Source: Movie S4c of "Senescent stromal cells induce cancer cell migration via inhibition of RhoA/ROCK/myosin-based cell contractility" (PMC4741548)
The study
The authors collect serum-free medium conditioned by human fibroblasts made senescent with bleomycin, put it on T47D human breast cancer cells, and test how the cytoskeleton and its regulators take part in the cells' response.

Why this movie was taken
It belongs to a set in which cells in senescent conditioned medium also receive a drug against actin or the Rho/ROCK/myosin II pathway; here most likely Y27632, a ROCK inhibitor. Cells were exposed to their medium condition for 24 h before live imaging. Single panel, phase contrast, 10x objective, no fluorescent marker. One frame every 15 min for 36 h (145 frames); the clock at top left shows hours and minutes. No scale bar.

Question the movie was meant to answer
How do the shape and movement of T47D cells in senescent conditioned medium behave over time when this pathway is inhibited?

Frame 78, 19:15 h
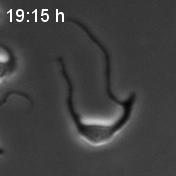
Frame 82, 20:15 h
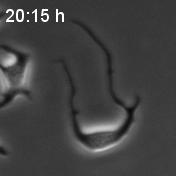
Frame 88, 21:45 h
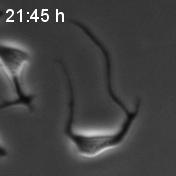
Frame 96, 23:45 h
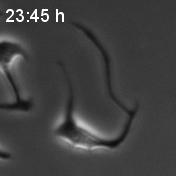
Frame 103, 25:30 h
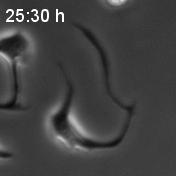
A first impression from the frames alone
Fine parallel lines along the rear edge of a body that should have little ROCK-driven contractility. Seen: from about 20:30, and most clearly at 21:30-24:30, close-ups show several fine lines in the thin body. They run parallel to the rear edge and span the two arm bases. They tilt with the edge as the body shifts toward the shorter arm, and they overlap in time with the scalloped front. No earlier note describes them. Known: effective ROCK inhibition usually dissolves central stress fibres, whereas arc-shaped edges between adhesions are typical of cells under tension. Inference: the lines could be ROCK-independent transverse actin bundles (for example MLCK- or MRCK-driven), aligned microtubules or intermediate filaments, or folds in a stretched sheet. If they are actomyosin bundles, the block is incomplete or the drug is not the one assumed. Fringes of the bright phase halo are a serious alternative, because they would also follow the edge.

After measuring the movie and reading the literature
Faint lines along a drugged cell's rear edge
In one breast cancer cell probably treated with a ROCK inhibitor, two or three faint stripes ran along the rear edge for about two hours while the body was stretched between two arms, but the movie cannot show what they are and they do not show that the drug failed.

No filament is labelled and no pixel size is given, so what the lines are cannot be tested here. The count is one cell and one episode.

A T47D cell, probably in senescent medium with Y27632 (file order and supplement list), hangs its thin body between long arms. The first reader saw fine parallel lines along the rear edge from 20:30 to 24:30 and asked whether they are contractile bundles that ROCK inhibition should have removed.

Some lines are there. One lies 3.0-3.75 px inside the rear edge: 8 of 11 rear edges at frames 73-83, 8 of 8 at 84-91, 10 of 13 at 92-104, but 3 of 42 at frames 30-72 and 0 of 33 after 104. It turns with the edge over about 50 degrees. It starts near 18:00 h, as the third process takes over as right-hand anchor. A true stack of two lines is measurable only at frames 84-91: 6 of 8 rear edges, against 0 of 248 other edges in the movie. From frame 92 the stack test is 0 of 13, and the remaining line no longer spans the body evenly. So the observation is partly confirmed.

Several results cut against a fibre reading. The ridges lie near multiples of 3.5 px. A single line near the edge occurs in all five movies measured. The two-line test is positive at 54 of 195 edges of the blebbistatin movie, where I see no fibres. Two anisotropy tests did not discriminate. Against a simple fringe: the same bright edge lacks lines earlier, and the two-line test gives CT04 0 of 226, Sen CM 1 of 177, FM+CT04 4 of 170.

I lean, at about 45%, to ordinary strands aligned by stretch, mainly microtubules, with the edge line partly a rim effect. This is inference. The paper's Y27632 cells have tubulin throughout body and arms and no transverse actin array, whereas its Rho-activated cells show actin stress fibres (Fig 5m); taxol-treated cells show curved tubulin bundles near edges (Fig 3a). It reports no lines in phase images. If the lines were actomyosin, there is precedent: peripheral stress fibres are less affected by Y-27632 in fibroblasts (PMC7415145), although BT549 breast cancer cells lose theirs (PMC4467435).

The lines therefore give no evidence of incomplete ROCK block. Tubulin and LifeAct at high magnification would settle it.

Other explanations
1. Optical edge fringes for the whole stack, about 25%. For: near-equal spacing parallel to the edge; 54 of 195 blebbistatin edges positive. Against: 0 of 248 other edges in the same movie, CT04 0 of 226 with a brighter halo (145 against 114); line strength varies along an edge with near-uniform halo.
2. Actomyosin bundles surviving ROCK block (MLCK- or MRCK-driven), about 15%. For: peripheral stress fibres less affected by Y-27632 in fibroblasts, MLCK can substitute (PMC7415145). Against: Y27632 cells in the paper show patchy peripheral actin, no cables; Y-27632 removed stress fibres in BT549 cells (PMC4467435). Rho-activated cells do show actin stress fibres (Fig 5m), so the stain would have shown them.
3. Folds in a stretched sheet, about 10%. The front is scalloped at about 92-99; no test separates it.
4. Compression or grid artefact, under 5%: the line rotates smoothly with the edge.
5. Different drug: file order supports S4c but nothing in the movie proves it.

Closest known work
PMC4741548 (source, opened) is nearest: same cells and drugs, microtubule bundles in tails and reduced actin edges; what is left as new is only that lines can be seen live in the body of one cell. PMC7415145 (opened, passages): peripheral stress fibres less affected by Y-27632 in fibroblasts, MLCK/ZIPK substitute; HeLa and fluorescent myosin, so it covers the actomyosin rival. PMC4467435 (opened, passages): 10 uM Y-27632 for 1 h removes stress fibres in BT549 breast cancer cells; no phase lines. PMC4559901 (not opened, abstract opening only): stress fibre mechanics under ROCK and MLCK inhibition.

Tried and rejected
Structure-tensor coherence: contaminated by arm borders. Shear-scan continuity with block-shuffled null: passes in most frames, including those without visible stacks. Fringe test at every bright edge: single line common in all movies, stack restricted in this movie but not in blebbistatin. Scripts that failed and were rerun: checks. Literature searches found nothing closer.

